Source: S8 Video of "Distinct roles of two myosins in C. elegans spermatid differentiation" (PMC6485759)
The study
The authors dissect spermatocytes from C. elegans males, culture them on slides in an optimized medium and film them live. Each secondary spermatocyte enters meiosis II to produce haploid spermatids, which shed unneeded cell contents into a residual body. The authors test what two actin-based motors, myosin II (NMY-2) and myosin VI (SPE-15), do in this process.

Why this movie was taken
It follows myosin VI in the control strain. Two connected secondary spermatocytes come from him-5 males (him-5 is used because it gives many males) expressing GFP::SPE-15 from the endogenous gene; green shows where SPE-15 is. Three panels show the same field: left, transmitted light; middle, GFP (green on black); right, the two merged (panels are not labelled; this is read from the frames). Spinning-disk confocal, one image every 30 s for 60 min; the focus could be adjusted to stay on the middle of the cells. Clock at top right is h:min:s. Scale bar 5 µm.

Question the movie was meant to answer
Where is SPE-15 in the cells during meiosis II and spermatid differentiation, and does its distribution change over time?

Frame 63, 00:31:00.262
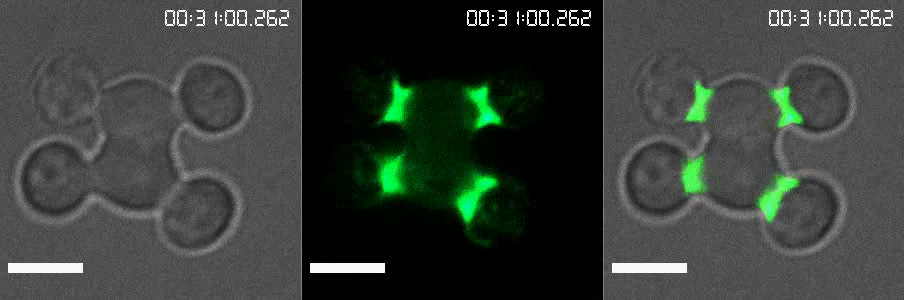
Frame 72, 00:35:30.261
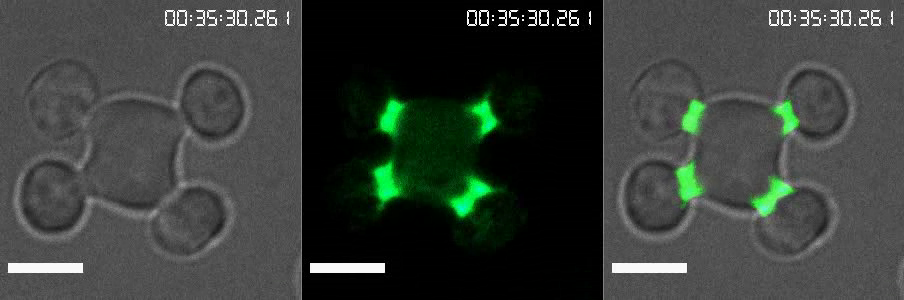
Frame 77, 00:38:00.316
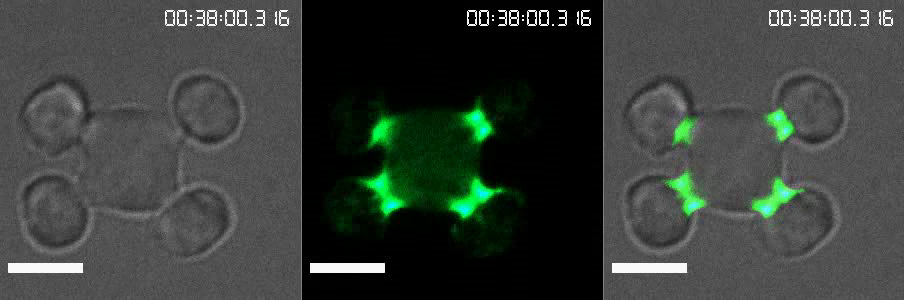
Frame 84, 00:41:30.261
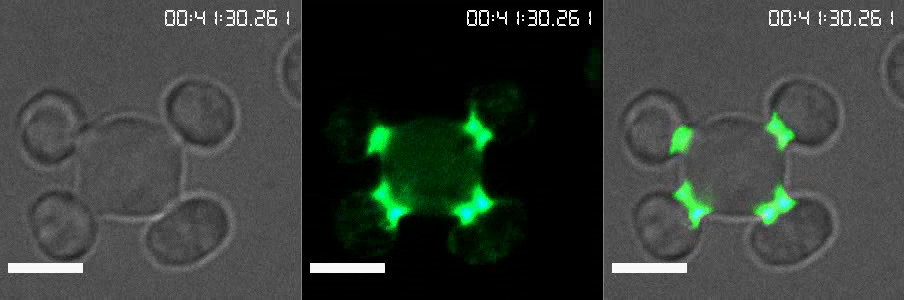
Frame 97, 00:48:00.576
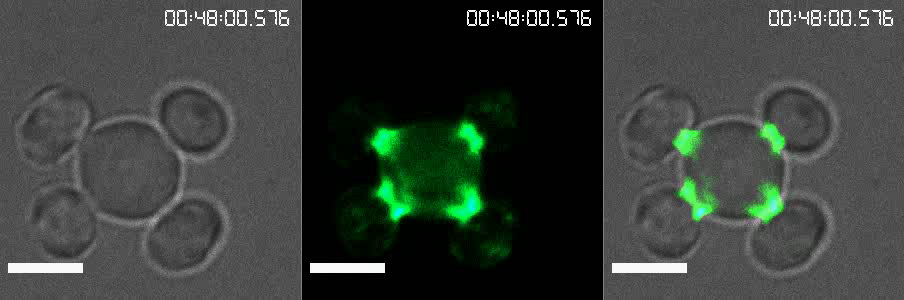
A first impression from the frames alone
Myosin VI reverses its distribution: first cleared from the residual body, later discarded into it, starting before neck narrowing ends. Frames show: the residual body is almost free of SPE-15 at about 19.5-27 min. A haze then rises from about 29-31 min, pauses near 40 min, and climbs faster after 48 min, while the spermatid interiors gain no matching haze. The haze at the centre of the residual body keeps its level through the refocus at 56 min, so it is not just blur from the collars. Established: myosin VI moves toward actin pointed ends, and actin is known to end up in the residual body. Inference: a fixed motor direction on unchanged tracks does not easily explain both exclusion and later entry. Collar actin may be disassembled or re-oriented, or the motor may be released only on the residual-body side. The early rise, pause and late rise suggest two release phases, perhaps leakage first and ring disassembly later.

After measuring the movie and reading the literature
Sperm-making motor also fills the discarded cell remnant
In three of three films of dividing worm sperm cells, myosin VI, known for forming rings at the necks between the sperm and a shared leftover body, also builds up inside that leftover body; whether it comes from the rings is untested, and much of the late brightening may be the body shrinking.

What could not be tested comes first. The claim that myosin VI (SPE-15) is released from the neck rings into the residual body (RB) needs ring photobleaching, z-stack sums and a live actin marker. None is available in these files. A volume check that I could run went against late release: after about 36 min, RB haze intensity multiplied by RB volume is flat in 3 of 3 movies. In S8 the mask includes the collars, and direct half-widths shrink only about 5%, so that movie is undecided; S14 is cleaner and shows no late gain.

What is seen is simpler. In 3 of 3 GFP::SPE-15 movies the RB fills with signal: S8 from 16 to 90 grey levels, S14 from 55 to 112, S9 (nmy-2) from 34 to about 51. In S8 it is not glare from the bright collars: equally near points outside the cells stay at 0-5.5, and nothing changes at the 56-min refocus. The rise starts while collar span is still falling from 3.2 to 2.1 um. None of 4 S8 spermatids gains to match, though one ends slightly above its start.

Three parts of the first reader's account do not hold. Early 'clearing' is mostly the loss of cytosolic signal everywhere as the motor goes to the cortex, and in S14 the early RB is not darker than the spermatids. The pause starts at a focus change. Two phases recur in 0 of 2 other movies.

The best explanation, an inference, is that while the neck closes some motor enters or stays in the RB as a diffuse or loosely bound pool. In S14 the haze sum grows from 67 to 96 while collar excess drops from 43 to 16, which fits transfer from the ring, but the spermatid interior could also supply it: 4 of 4 S8 spermatids dim during the early rise. Afterwards shrinkage of the RB may account for most of the brightening. Binding to RB actin is not excluded. The ribosome movie S3 does not settle the compaction rival. No reversal of motor or track direction is required.

The source paper prints the RB filling in Fig 4E without discussing it; Fig 2F stops at 30 min, and the S6F legend explains cytosolic antibody stain by motorless isoforms. Actin was already known to be discarded in the RB. What remains new is a modest measurement: the actin motor accumulates there too, beginning in S8 before the neck has finished narrowing.

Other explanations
1. RB compaction of a fixed pool: for, intensity times volume flat late in 3 of 3 movies. Against, it cannot explain the early rise in S14, whose haze sum grows; S8 half-widths fall only about 5%. RPL-5::GFP in S3 (one movie) rises about 1.2-fold while its ellipsoid volume does not fall (x1.09), so it neither confirms compaction nor excludes a scale effect. Probability 0.6 as main cause of the late rise, 0.15 for the early rise.
2. Out-of-focus collar light: for, collars are saturated and move inward; against, mirrored outside points 0-5.5 and no step at the 56-min refocus. Probability 0.05 as main cause.
3. Motor bound to RB actin rather than free: for, the source reports actin sealed into the RB, late S8 haze is patchy, and SiR-actin inside the RB rises 111 to 177 in S4 (its mask also grew). Against, even mid-plane haze without a bright rim at first. Probability 0.35, not excluded.
4. Early rise drawn from the spermatid interior pool through the open neck: for, 4 of 4 S8 spermatids dim between frames 50-55 and 64-69; against, some leave focus then, and in S14 spermatids are already dim. Probability 0.45 for the early part.
5. Reversal of motor or track direction: not measured and not required. Probability 0.05.
6. Two release phases: pause coincides with refocus, 0 of 2 repeats. Probability 0.05.

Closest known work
PMC6485759 (opened; source) is the nearest: same protein, movement to the boundary, actin sealed into the RB, and RB-filled images in Fig 4E. Left as new: only the measurement that the RB haze rises in 3 of 3 movies, starting in S8 while the neck narrows.
PMC8021524 (opened at passages, review): SPE-15 ring and discarding of actin and microtubules in the RB; no fate of the motor itself in those passages.
PMC11040104 (opened at passages): minus-end directionality of SPE-15 in vitro; no RB time course in those passages.
PMC3154908 (abstract start only): Drosophila myosin VI at actin cones.
PMC9713428 (abstract start only): Auanema spermatocyte partitioning.
Kelleher et al. 2000 is cited by these papers but was not opened.

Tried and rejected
- Duplicate frames: none found.
- Blur as cause: rejected by mirrored points and refocus.
- Late ring-to-RB transfer, which my first draft favoured at 0.55: lowered after intensity times volume came out flat.
- Two-phase release: not supported.
- S15 detergent test: thresholded display, and the box included collars.
- S4 inner/rim: mask grew with brightness, weak only.
- S8 whole-RB masks: include collars, so volumes are unreliable.
- Seven searches gave no separate report of SPE-15 dispersing into the RB.

